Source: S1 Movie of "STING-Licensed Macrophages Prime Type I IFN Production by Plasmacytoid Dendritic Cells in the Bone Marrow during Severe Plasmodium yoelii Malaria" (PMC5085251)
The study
The authors use mice infected with the lethal malaria parasite Plasmodium yoelii 17X YM to study early innate immune responses, including those of plasmacytoid dendritic cells (pDCs) and CD169+ macrophages in the bone marrow.

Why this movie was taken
It is the uninfected (naïve) control for movies of infected mice. It is a montage of intravital two-photon time-lapse clips of tibia bone marrow in live, anaesthetised Ptcra-Gfp mice, with the bone thinned to about 100 µm. GFP (green) is expressed almost exclusively by pDCs in the marrow (>95%). CD169+ macrophages (red) are labelled by PE-conjugated anti-CD169 antibody injected intravenously 16 h before imaging. Display colours differ between clips: the first frame shows cyan-blue cells, probably the GFP channel, and red to white cells; the last shows green cells, red to yellow cells and blue areas at the edges that the paper does not explain. The figure legend gives 30 s per frame for tracking. Printed clocks differ between clips and are not one continuous time. No scale is given.

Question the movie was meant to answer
How do pDCs behave over time, relative to CD169+ macrophages, in the marrow of uninfected mice?

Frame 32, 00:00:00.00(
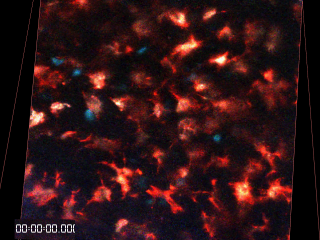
The marrow of this uninfected mouse holds two innate partners: a dense network of resident CD169+ macrophages and a sparse population of pDCs. From other work, CD169+ macrophages support erythroblasts, help retain stem cells and clear blood-borne material. pDCs develop in the marrow, leave through its sinusoids, and make large amounts of type I interferon when TLR7 or TLR9 senses nucleic acid. Infection could bring the two together, with macrophages passing activating signals to pDCs, so this control asks how pDCs move and how long they stay beside macrophages without a parasite.

At the start, anti-CD169 outlines many macrophages with thick bodies and branching processes that reach toward one another, as expected of settled, tissue-sampling cells. The few clear GFP+ cells, presumably pDCs, are small, compact and scattered, with no obvious clustering. One lies against a macrophage body, while another sits rounded in a gap between macrophages. That gap is probably not empty but packed with unlabelled haematopoietic cells. Some pDCs are slightly elongated, which could mean crawling or squeezing between neighbours. A single frame cannot show motility, and apparent contact may be overlap in depth, so whether these pDCs patrol or pause remains open.

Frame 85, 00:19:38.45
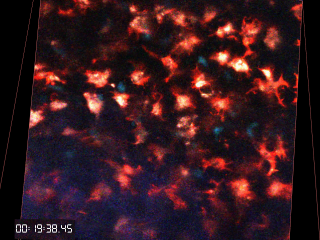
The pDCs move through a fixed macrophage scaffold, each at its own pace. Over nearly 20 minutes the CD169+ macrophage bodies keep their places, as expected of resident cells. Meanwhile, the pDC that lay against a macrophage body separates within about three minutes and apparently continues toward a branched macrophage before its track is lost, so that contact was brief or only overlap in depth.

Other pDCs linger. The rounded one in the gap stays nearby but becomes angular, and its new neighbour bends into a crescent, probably through actin-driven probing or squeezing between unlabelled cells. Another settles beside a macrophage at about six minutes and is still there at the end, roughly 14 minutes later, so proximity can persist without infection, although this does not demonstrate signalling.

One macrophage process curves around a dark space, perhaps holding an unlabelled haematopoietic cell. Macrophages sharpen in the upper marrow and blur in the lower, where a diffuse haze brightens, suggesting a focal shift, so neither this apparent branching nor every pDC arrival is necessarily real.

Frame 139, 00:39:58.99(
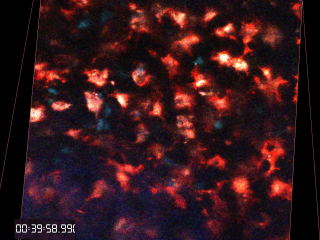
The pDCs keep alternating between holding position and travelling, while the macrophages remodel their arms without moving their bodies. The pDC that had lingered beside a macrophage lengthens at about 21 minutes, crawls two to three cell widths in some four minutes, pauses at the corner of another macrophage and fades by about 30 minutes. Its first stay, about 15 minutes in all, thus ended by active crawling. The pDC in the gap stretches out, then rounds up again after creeping only about one cell width, so shape change need not mean migration. Its crescent-shaped neighbour unfolds and fades, probably by leaving the imaged depth.

Another pDC comes out from beside a macrophage higher in the field, reaches the arm tip of a second by about 27 minutes, hovers for several minutes, and overlaps a third macrophage's body from about 36 minutes. Anti-CD169 signal curves around it there, but that macrophage was already crescent-shaped before the pDC arrived, so the curve is not evidence of an embrace. Stacking in depth is possible, and a second pDC alongside makes its identity uncertain. One more pDC stays near its macrophages throughout.

In the lower part of the field, a branched macrophage draws its upper arms into a loop, closed by about 29 minutes and still closed ten minutes later. It may be embracing an unlabelled haematopoietic cell. No large pDC cluster forms.

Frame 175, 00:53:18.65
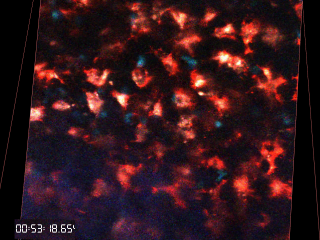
The pDCs mix crawling with long pauses at macrophage edges. One near the upper border of the imaged marrow creeps a short way and pauses for several minutes. It then stretches, turns sharply and crawls about three cell widths in roughly four minutes, stopping near a macrophage, as expected of actin-driven squeezing between unlabelled cells. The pDC in the gap barely shifts for the full 13 minutes; it has been visible within two cell widths of its starting point since the clip began, so some naïve pDCs hold position while others travel, probably under local adhesive or chemokine cues.

The pDC overlapping a macrophage slides to its border within about four minutes and stays there. Once the GFP leaves, the macrophage's crescent gives way to a rounder body with several dark pits, through remodelling or a slight change of depth. Another pDC waits at a macrophage tip for about 11 minutes, then the GFP shape lengthens as a second pDC appears beside it; this may be two cells touching.

Between the lower macrophages, a pDC drawn out with a trailing tail crawls about three cell widths in some six minutes, then stops and becomes branched. The macrophages stay anchored, and one keeps its loop. No large pDC cluster forms.

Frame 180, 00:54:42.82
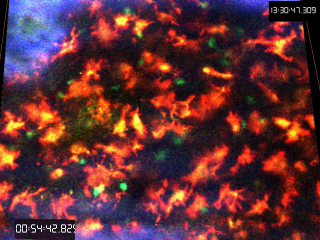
The marrow here shows the same division between a macrophage network and scattered pDCs, but this is a new clip with a different field and cell arrangement, so no cell can be followed from the previous frame. The running clock simply carries on from the first clip across a blank gap, so the differences are not a response over 84 seconds.

CD169+ macrophages look more crowded and more branched, some with arms nearly touching, perhaps because of local niche, depth or display settings. One stretches along the edge of a region that the movie's own key marks as bone, presumably seen through collagen second-harmonic signal. That places it near the endosteum, the inner bone surface.

Small, mostly compact GFP+ pDCs remain dispersed, with roughly 15 to 20 visible. Several sit beside macrophages; of two especially bright ones low in the field, one abuts or overlaps a macrophage and the other lies just apart. The diffuse, speckled GFP-channel patch beside a macrophage lacks clear cell outlines, so it may be autofluorescence or out-of-focus signal rather than a pDC cluster. Contact durations and motility here cannot be judged from a single frame.

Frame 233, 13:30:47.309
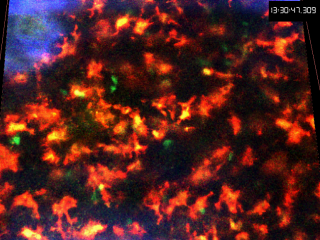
The pDCs again combine long contacts with local crawling among anchored CD169+ macrophages. The 13:30 stamp never changes, so this is not a 12-hour jump, and the running clock is out of step with the images. The interval holds 14 new images, about seven minutes at the legend's 30 seconds each.

The bright pDC abutting a lower macrophage becomes teardrop-shaped, its narrow end apparently tethered to a macrophage arm, and holds there for most of the interval before dimming. This looks like a lasting adhesive contact without infection, though neither signalling nor uptake is shown. Its free neighbour elongates, then fades, probably by crawling out of the imaged depth. Near the left edge, two pDCs come together end to end under a macrophage, but only one compact shape remains, so the pairing was transient. In a gap, a slender pDC is joined by a second GFP spot that appears just above it, and together they make a two-lobed form, so this is probably two cells touching rather than one squeezing. A thin pDC also appears at the border of a macrophage farther right.

Some macrophage arms vanish as others sharpen, probably partly from focal drift. The speckled patch stays put, favouring autofluorescence over a pDC cluster.

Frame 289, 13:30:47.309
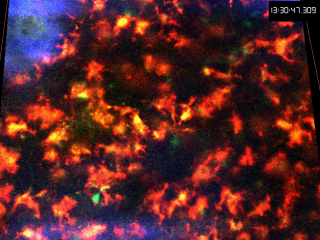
Two naïve pDCs stay with macrophages through this interval, about seven minutes at 30 seconds per image, while many others slip from view. The pDC at the lower macrophage soon brightens again, so its earlier dimming was not the end of the contact; it had probably drifted partly out of focus. It holds its teardrop shape for most of the interval, lengthens briefly, then compacts without losing its narrow link to the macrophage, where GFP and anti-CD169 overlap. This suggests adhesion with a cell body still free to change shape, but overlap cannot show signalling or membrane transfer. The pDC at the macrophage farther right rounds up and stays on that border, dimming at times.

Near the left edge, a compact pDC moves up against a macrophage, thins to a sliver along its arm and disappears, more likely by slipping out of the imaged depth than by being engulfed. The two-lobed form separates into two spots that fade in turn, supporting two touching cells.

Across the field, the clearly visible pDCs fall from about 15 to about six. The tethered one stays bright, so this is not a general loss of GFP signal; cells crawling out of the thin imaged layer, helped by slow focal drift, would explain it. The macrophage bodies stay anchored and no pDC cluster forms, so long contacts alone would not distinguish infection from this baseline.

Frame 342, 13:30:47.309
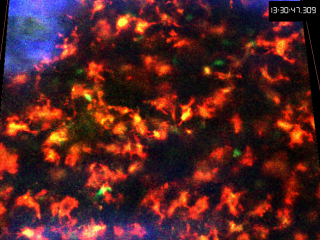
The long-contact pDC now draws its body in toward its macrophage instead of only holding on beside it. Its teardrop body lengthens along the contact until GFP forms a continuous hook curving over the macrophage. The body then shortens and ends about a cell width closer in, with strong GFP/anti-CD169 overlap. Extending along the arm and then pulling the body up suggests actin-driven crawling on an adhesive surface, although uptake or membrane transfer is not shown. The hook also suggests that the narrow link is partly the pDC's own process.

In the upper right marrow, a pDC appears against a small bright double-signal body, then separates and elongates away from it, leaving that body in place. The pDC at the border of the macrophage lower down on the right stretches away into the space before the next macrophage and fades; a compact pDC then brightens at that spot, probably the same cell coming back into focus. The hazy pDC in the central gap fades, probably into another depth.

Visible pDCs stay few, around seven, and dispersed, and the macrophage bodies remain anchored. Even close, shape-changing contacts therefore belong to the uninfected baseline.

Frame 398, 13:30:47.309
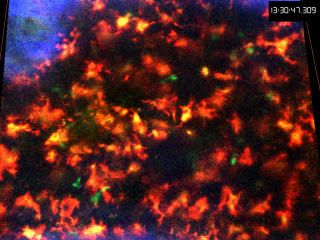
The long-contact pDC reverses its inward pull: it stretches back out into a rod, gathers its body at the far end nearly two cell widths from its innermost position, then stretches partway back in and finally shortens and dims. Its inner tip overlaps anti-CD169 signal for most of this, so it probably stays tethered there while actin-driven protrusion and contraction move the rest. The pull was thus one reversible phase, and the return of a whole cell argues against engulfment.

A second pDC becomes visible beside a hazy macrophage nearby, travels toward this pair and ends branched just short of it, too late to call a meeting. Higher up, the pDC overlapping a macrophage leaves it, moves toward the speckled patch and fades, probably into another depth. Another lingers beside a macrophage on the right, shifting slightly. The small double-signal body stays put without its pDC visitor, so it is probably not a migrating pDC.

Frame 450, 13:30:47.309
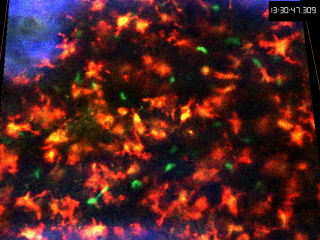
The long-contact pDC stays anchored to its macrophage while its body changes shape. It rounds up midway with its link hardly visible, then lengthens again, ending as a compact body on a thin, straight GFP+ stalk whose inner tip still overlaps anti-CD169. This supports a pDC process, rather than only a macrophage arm, as the tether. The second pDC never joins the pair: it turns away, moves up past the neighbouring macrophage and fades.

In the central gap, a pDC brightens, rounds, broadens and then elongates while creeping a short way, as expected of slow squeezing between unlabelled cells. Below it, another appears and curls into a crescent, perhaps around an unlabelled neighbour. A third visits a small double-signal spot briefly, then separates, while the spot remains.

Clearly visible pDCs roughly double, from about ten to about 20, especially in the upper marrow. That only restores the number seen when this clip opened, so it is no evidence of recruitment above baseline. Cells moving in depth could account for it, with the slow change in which macrophage arms are in focus contributing. The pDCs stay dispersed and the macrophage bodies anchored.

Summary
The marrow of uninfected mice holds an anchored network of CD169+ macrophages through which sparse pDCs move singly. In other work, these macrophages support haematopoiesis and pDCs make type I interferon on sensing nucleic acid; neither function is visible here.

In the first clip (00:00 to 53:18), one pDC separated from a macrophage within about three minutes, and another stayed beside one for about 15 minutes before crawling away. A third, in a gap between macrophages, was visible for all 53 minutes within two cell widths of its starting point, while others crawled about three cell widths in four to six minutes and stopped. Macrophages remodelled their arms but kept their bodies in place.

The second clip (from 54:42, a new field beside bone; later frames carry a frozen 13:30:47 stamp) holds 73 images, about 36 minutes at the legend's 30 s interval. One pDC apparently stayed tethered to a macrophage throughout. Its body was drawn in, swung out by nearly two cell widths, moved partway back, and ended as a compact body on a thin stalk. A second pDC stayed near the same macrophages for most of the clip, if it is one cell throughout. Other pDCs made short visits. Visible pDCs fell from roughly 15 to 20 to about six, then returned to about 20, without forming a large cluster.

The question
In naïve marrow, pDCs stay dispersed and behave unevenly: some crawl with pauses, some probe in place, and some remain beside stationary CD169+ macrophages. Contacts range from minutes to apparently more than half an hour, so a long contact alone is not a sign of infection. In later tracking of naïve tibia marrow, pDCs averaged about 7 µm/min (PMC9648966), so the long-stayers here need not be typical.

The movie answers this partly. The 00:00, 19:38, 39:58 and 53:18 frames show mixed motility, and the 13:30:47 series shows the long contact. Focal drift, overlap in depth and the missing scale prevent firm speeds or contact frequencies. Second-clip times are also uncertain: its clocks do not follow the images, and the first clip's clock steps by 42 s rather than 30 s. The movie cannot show signalling, or how infection changes this behaviour, without the infected movies.

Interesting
1. One pDC's body repeatedly extends and retracts while its inner tip overlaps anti-CD169 signal, ending on a GFP+ stalk. This could be an adhesive tether. I am confident of the shape change, less sure of true contact. Test: high-resolution 3D imaging with a membrane dye, then integrin blockade.

2. Some macrophage arms form loops around dark spaces. One closes at about 29 minutes in the first clip and lasts to its end, about 24 minutes. They may hold unlabelled haematopoietic cells, such as erythroblasts. I am fairly sure of the loops, unsure of their contents. Test: label erythroblasts (Ter119, CD71) and neutrophils, and image full depth.

3. A small double-signal body, first seen at the end of a rod-shaped macrophage, stays in place while a pDC visits and leaves; a second such spot is visited later. They could be macrophage fragments, autofluorescent cells or macrophages carrying pDC material. I am confident that they persist, but their identity is a guess. Test: compare with GFP-negative and isotype-injected mice, using spectral imaging, then stain fixed marrow for macrophage and pDC markers.

